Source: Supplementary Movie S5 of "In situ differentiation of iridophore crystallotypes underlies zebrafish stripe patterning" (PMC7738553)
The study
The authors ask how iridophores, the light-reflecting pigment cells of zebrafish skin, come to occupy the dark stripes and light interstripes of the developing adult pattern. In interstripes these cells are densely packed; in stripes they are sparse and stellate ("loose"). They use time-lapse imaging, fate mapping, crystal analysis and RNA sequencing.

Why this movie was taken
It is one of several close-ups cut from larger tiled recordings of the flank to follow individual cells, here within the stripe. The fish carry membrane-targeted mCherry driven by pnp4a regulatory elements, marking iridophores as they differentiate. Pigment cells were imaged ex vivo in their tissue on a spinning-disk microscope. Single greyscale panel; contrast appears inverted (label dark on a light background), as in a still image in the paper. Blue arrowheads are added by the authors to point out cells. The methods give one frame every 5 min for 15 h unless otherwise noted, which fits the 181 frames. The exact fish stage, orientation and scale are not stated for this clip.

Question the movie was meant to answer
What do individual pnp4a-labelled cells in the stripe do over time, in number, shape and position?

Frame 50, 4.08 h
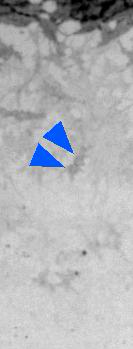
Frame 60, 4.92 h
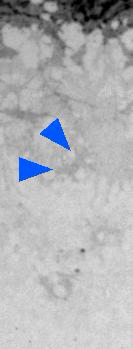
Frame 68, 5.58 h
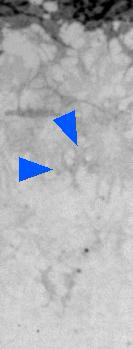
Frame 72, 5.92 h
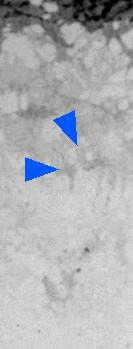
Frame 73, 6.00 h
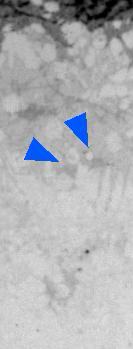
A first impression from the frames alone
Two probable sisters take different routes: one enters the stripe, the other follows its margin. The frames show a rounded cell split at about 4.0 h. Its probable daughters lie side by side near 6.0 h. One then advances deeper in bouts (about 6.7-8.3 h and 10.75-11.6 h), while the other slides along the sheet edge from about 8.5 h and stays there. They share tissue and birth time, so general drift cannot explain the divergence. Inference: a small difference in starting position, contact between the sisters, or unequal inheritance could set the route. If common, one margin division would both seed the stripe and keep a cell at the margin. This is one pair, and the sister's identity between 4.9 and 6.0 h depends partly on the authors' arrowheads.

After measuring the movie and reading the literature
Sister pigment cells separate after one division
In zebrafish skin, one young reflective pigment cell divides and its two daughters move apart, one deeper into the dark stripe and one sideways, which is what the authors chose this clip to show.

What is missing comes first. This is one sister pair in one movie, without a nuclear or fate marker. No cause of the divergence can be tested here, and my attempt to track pairs in S2-S4 failed.

The observation itself holds. A faint stellate cell rounds up at about 3.8 h and divides. With arrowheads masked and three frames averaged, the joined patch can be followed as it separates into left and right bodies between 5.1 and 5.9 h. Overlap before then leaves slight doubt.

The left daughter goes down into the stripe, fast at 6.6-8.3 h and 10.7-11.7 h (about 14-15 um/h) and slowly in between (3 um/h). The right one slides along the edge. They end about 59 um apart, having moved about 73 and 42 um from the mother. Local structures sink by 3-6 px, more than the interstripe suggests, but the descent is about 82 px. The second cell is cut by the crop from about 9 h, so 'stays there' is only partly visible, and late on a process at its position points into the stripe.

The biology is less special than proposed. The 'sheet' is not the dense interstripe, which is the dark band at the top. The authors mark xanthophore-like cells in the faint field and place the event within the stripe. So this does not show an interstripe margin seeding the stripe. Nor is the divergence unusual. I read 35 of the 38 migration arrows in Supplementary Fig. 2d; 35% of cell pairs end at least as far apart as these sisters, and 46% differ as much in angle. Against this, only 3 of 35 cells moved as far as the descending daughter, and the other's direction is 5 degrees outside the nearest arrow. The reference is rough. Free space and starting position would be enough, but that is inference. Sister repulsion could help early; the late bout starts with centroids already 46-48 um apart.

By eye, 0 of 4 other clips show an equally clear separation. S2 has a weaker case, with one daughter apparently joining the interstripe edge.

The finding is in the source paper: the Movie S5 description states it, Supplementary Fig. 1e shows both daughters at four times, and the text cites the movie for migration away from the interstripe. Earlier work on contact-based spacing of pigment-cell clones (PMC4853480) fits the ordinary reading. What is left is the stop-and-go timing of one cell. Interest is low.

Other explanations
1. Contact repulsion between daughters (contact inhibition of locomotion). For: they separate soon after splitting. Against: the second bout (10.7-11.7 h) comes when centroids are already about 46-48 um apart; contact by long processes was not scored. About 12% as a main cause.
2. Unequal inheritance or fate. For: different routes from one division. Against: no fate marker; divergence unexceptional; both look like faint loose cells. Not testable here. About 4%.
3. Mistaken sister identity. For: blurred at frames 54-62, no nuclear label. Against: continuous split with arrowheads masked. About 3%.
4. Tissue drift or tracking artefact. For: local shifts of 3-6 px downward. Against: about 82 px descent. About 1%.

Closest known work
PMC7738553 (source, opened): same cells, same event, stated and illustrated. Left over: only the stop-and-go timing in 1 cell and my rough comparison with its Supplementary Fig. 2d.
PMC4853480 (opened, passages): clones of all three pigment-cell types spread dorsoventrally, with homotypic contact-based competition setting migration direction and spacing; clone scale over days, no tracked iridophore sister pair in passages read.
PMC4446668 (opened, passages): loose iridophores delaminate at the light-stripe margin and spread over the dark stripe, citing Singh et al. 2014 (not opened); here the mother is already loose and outside the dense sheet.
PMC5536867 (abstract only): contact inhibition of locomotion in neural crest; analogy only.

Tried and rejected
Drift as the cause: rejected, though local shifts reach 3-6 px. Dot tracking: the upper dot was lost after about frame 80; the lower held to about frame 171. Sister misidentification: tested by masking arrowheads. Margin division seeding the stripe from the interstripe: not shown; the mother lies about 100 px (over 80 um) below the dense interstripe. Tracking of pairs in S2-S4: failed, numbers not used. Lower unmarked cells: lineage unclear, not used. An edge detector jumped at frame 181 and was replaced by a half-level measure in left columns. Needed but not possible here: many nuclear-tracked sister pairs and follow-up to crystal formation.

